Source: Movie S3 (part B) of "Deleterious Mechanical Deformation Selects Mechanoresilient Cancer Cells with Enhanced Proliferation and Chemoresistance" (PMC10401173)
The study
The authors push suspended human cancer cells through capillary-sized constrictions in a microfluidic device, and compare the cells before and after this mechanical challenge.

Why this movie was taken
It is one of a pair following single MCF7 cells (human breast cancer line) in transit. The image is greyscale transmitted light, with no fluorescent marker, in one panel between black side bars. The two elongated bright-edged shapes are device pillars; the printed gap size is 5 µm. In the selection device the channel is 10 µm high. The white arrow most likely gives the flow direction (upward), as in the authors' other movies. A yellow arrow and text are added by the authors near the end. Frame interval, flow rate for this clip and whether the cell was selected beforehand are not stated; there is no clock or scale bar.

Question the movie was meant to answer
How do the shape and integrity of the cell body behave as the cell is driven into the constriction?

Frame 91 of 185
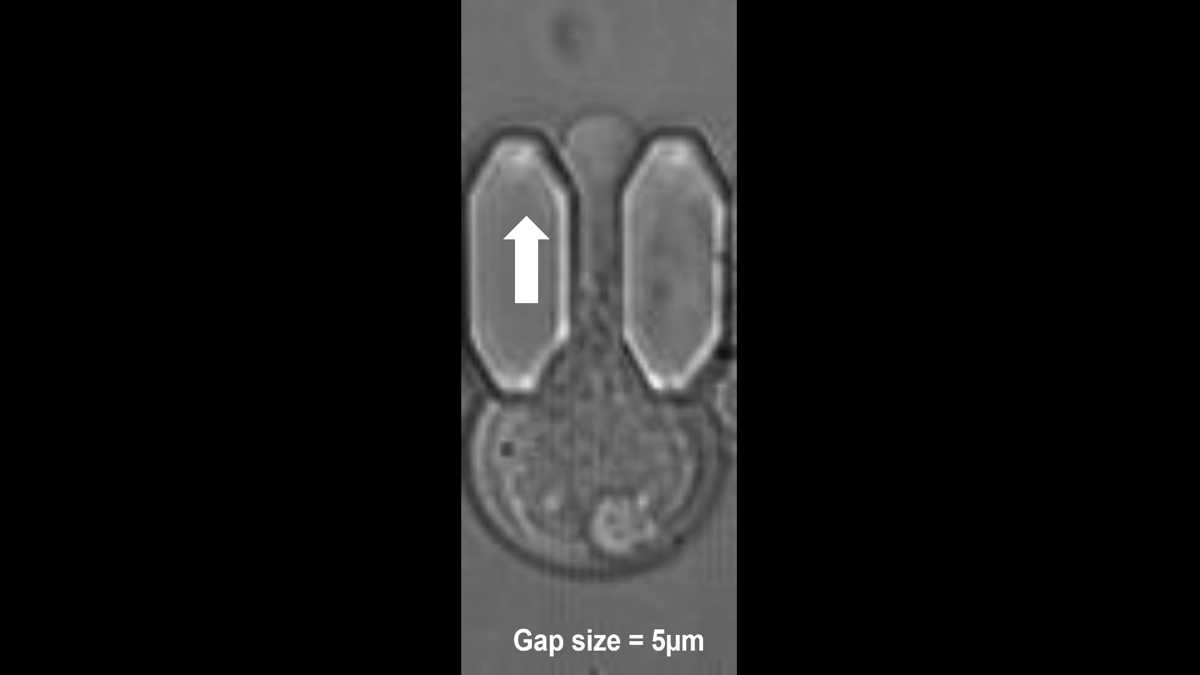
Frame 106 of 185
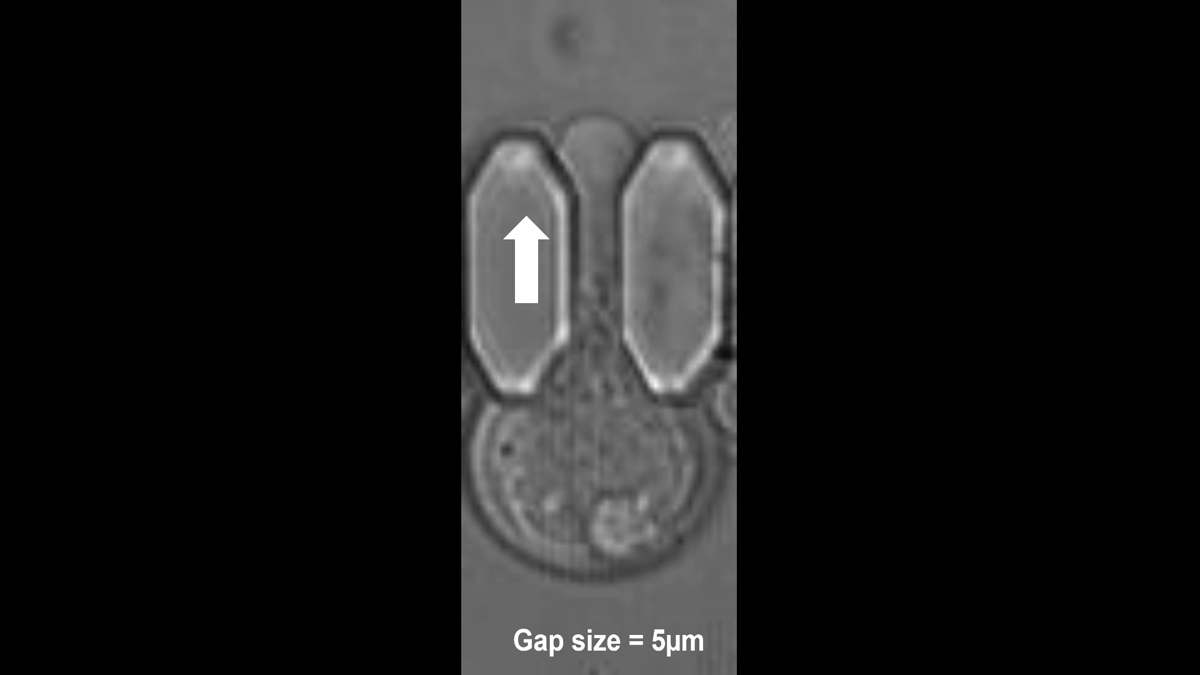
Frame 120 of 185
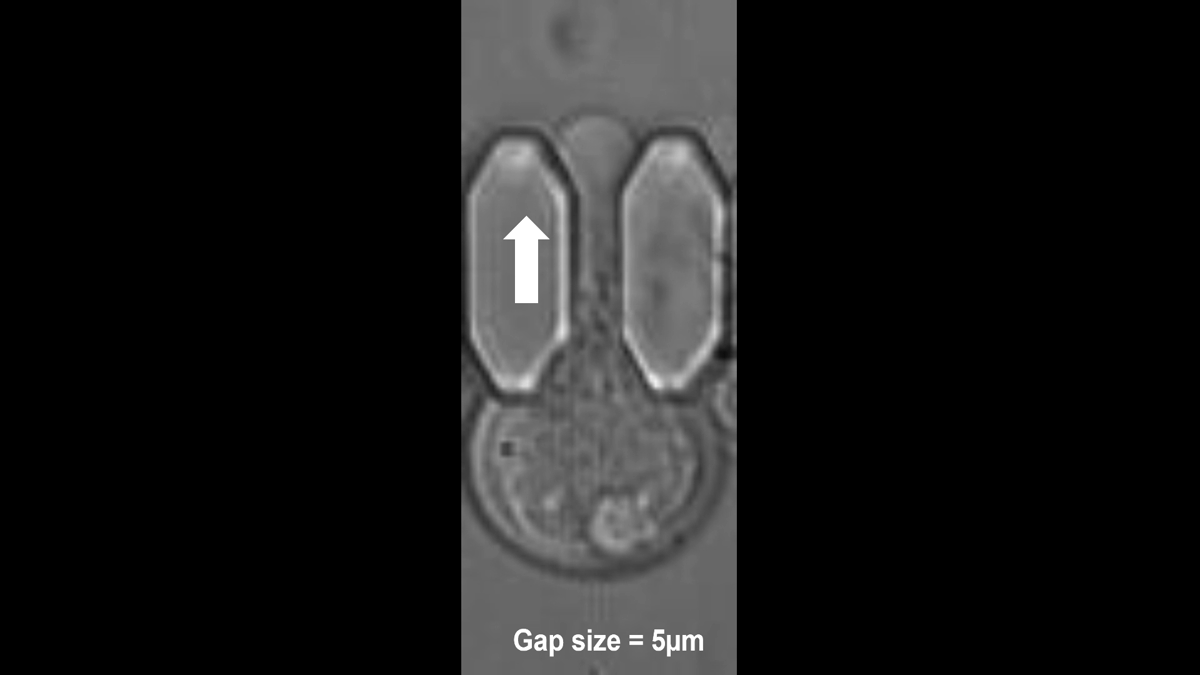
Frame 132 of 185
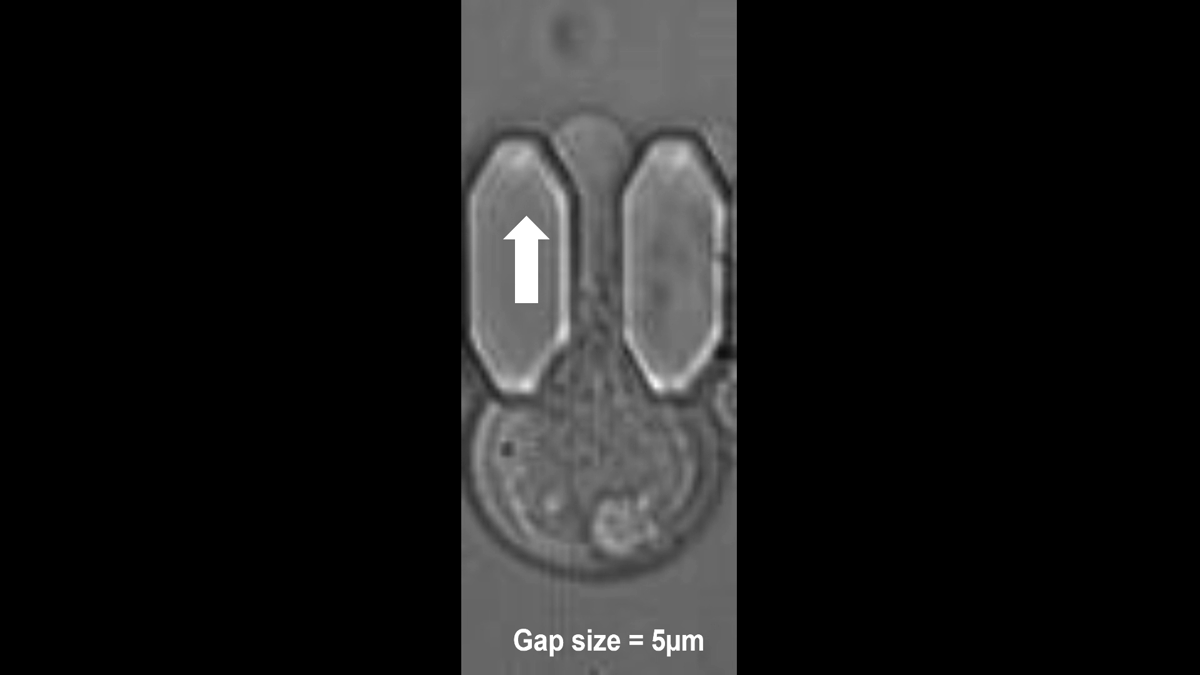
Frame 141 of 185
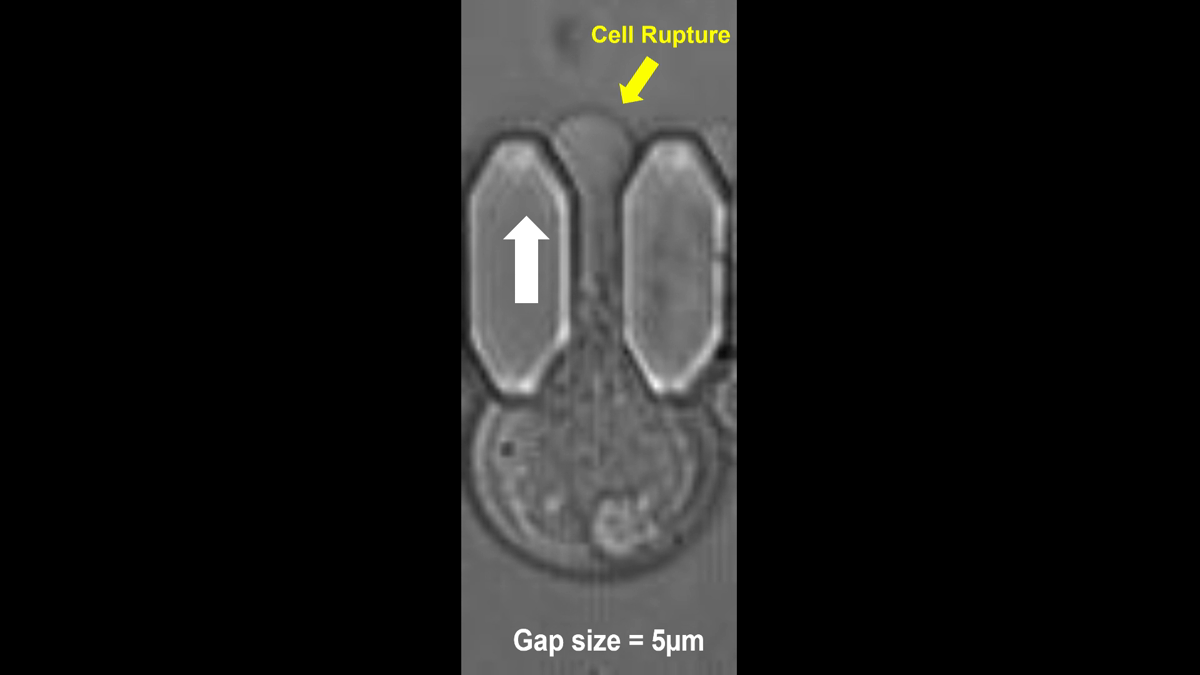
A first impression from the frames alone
The last two tip tilts and the collapse are spaced by about one sway period, suggesting cyclic loading of the tip. The frame-by-frame notes place the quick tilts at frames 90-94 and 121-122 and the start of collapse at about frame 149. These are roughly 28-30 frames apart, all toward the same pillar. The cell and pillars share a regular sway of about 28 frames per cycle, so the three events fall at nearly the same phase. If the sway comes from a pump or pressure cycle, the cell may have failed by ratcheting or fatigue: each cycle could peel or slip the tip a little further until it gave way. The notes treated sway and tilts separately. Three events could match by chance, and the opposite lean at frames 16-19 falls at a different phase. The sway could also be stage motion with no pressure change.

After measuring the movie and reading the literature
Cell-tip jolts not shown tied to sway
A trapped cancer cell's tip shifts sideways three times before collapsing, but four events in one cell do not show a link to the picture's regular sway, which moves cell and device together and also appears when a cell passes intact.

What cannot be settled comes first: there is no pressure trace and no uncompressed file, and only one rupturing cell. Cyclic loading is therefore untested directly, and the indirect tests do not support it.

A large MCF7 cell is held in a 5 µm gap with a clear bulb at the exit. The bulb does move in steps relative to the pillars: right at frames 16-18, left at 89-92, left at 120-121, then collapse from 149-150. The bulb's right flank, measured separately, shows the same directions. The picture also sways every 27.7 frames.

The first reader linked the two. Using all four events, the phase agreement is not significant (p=0.11-0.125). With the three selected events it is 0.03-0.045, but that choice was made after seeing them. Two sway extremes, at 41 and 68, have no tilt. Against my reading, all four events do fall within about a sixth of a cycle of the same extreme, and four events have little power.

If pressure were cycling, soft parts should move against the pillars. Bulb, rear and granules show 0.02-0.05 px at the sway period, where the same fit finds 1.44 px in the pillars. A cruder tip measure gave 0.6 px, broad and noisy, and I cannot make it agree with template tracking. Pillars, debris and cell move together while overlaid text stays still, so the sway looks like chip or stage motion. The one intact-cell movie has the same sway, and that cell's creep has no velocity peak at that period.

I first blamed the timing on video encoding, because the file refreshes every 15 frames and 3 of 3 tilts lie within one frame of that grid (3 of 4 events). A simulation went against this: none of six encoder settings turned a gradual tilt into a one-frame step, and four of six kept an abrupt tilt at its true time. Slow drifts elsewhere in the cell do not bunch on the grid. The real encoder settings are unknown, so I keep this as a minor rival.

The paper shows this rupture in Figure S3d, at 2.85-2.86 s. Panel matching suggests about 1 ms or less per frame, so a sway of about 25 Hz or faster (inference). Figure S1h finds similar survival under constant pressure and constant flow, which is only indirect. Neither tilts nor sway are mentioned in what I read. PMC7231304 describes syringe-pump ripple without held cells.

Verdict: real tilts and a real collapse in one cell; the claimed rhythm is not established and is most likely coincidence.

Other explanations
Encoder release of held motion (about 15%). For: refresh grid p=0.001 and 3 of 3 tilts on it; mpeg4 q20 delayed a tilt by several frames. Against: 6 of 6 settings left a ramp a ramp; slow rear and granule drifts do not concentrate on the grid (rank 7 and 4 of 15 offsets); bulb position is flat before the steps at 16 and 90, with no pent-up drift.
Vibration triggers slips without measurable loading (about 7%). For: event phases. Against: p=0.11-0.125 with all events; sway also present in the intact cell.
Pressure ripple with ratcheting or fatigue (about 5%). For: syringe pump used for selection. Against: no extra bulb or rear motion; creep of the intact cell has no peak at the sway period. A ripple giving less than about 0.05-0.1 px of cell motion is not excluded.
These rivals and coincidence can overlap.

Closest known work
Nearest opened: PMC10401173 (source), same cell and rupture, without tilts or timing. PMC7231304 (passages opened): step-motor vibration of syringe pumps makes flow unstable; a possible ripple source, but no held cell. Abstracts only: PMC9284186 (cyclic deformation ages red cells), PMC12520524 (fatigue rupture of fibrin clots), PMC11208511 (constriction causes nuclear rupture in breast cells). Left as new: only a description of three tip tilts before one rupture; no established mechanism.

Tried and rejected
First tracking run diverged from a sign error. Tip height from the dark-rim minimum gave 0.61 px at 27.7 frames, which goes against my reading; the peak is broad (0.48-0.59 px at 24-30 frames), residual 0.56 px, and template tracking of the bulb gave 0.03 px, so I give it little weight. In the intact cell, front position gave 0.36 px at 27.7 versus 0.29 at 33 frames, velocity no peak. The 15-frame grid was not significant in that movie (p=0.11). My argument that top bulb-change frames fall 7 of 7 on the grid counts neighbours: it is 5 clusters (17, 47, 62-63, 91-92, 121), and those at 47 and 62-63 carry little lasting shift. In the simulation the tracker reports about 2.6 px for an imposed 7 px mask warp, so it tests timing, not size. The encoder explanation in my first version is withdrawn as the main account.

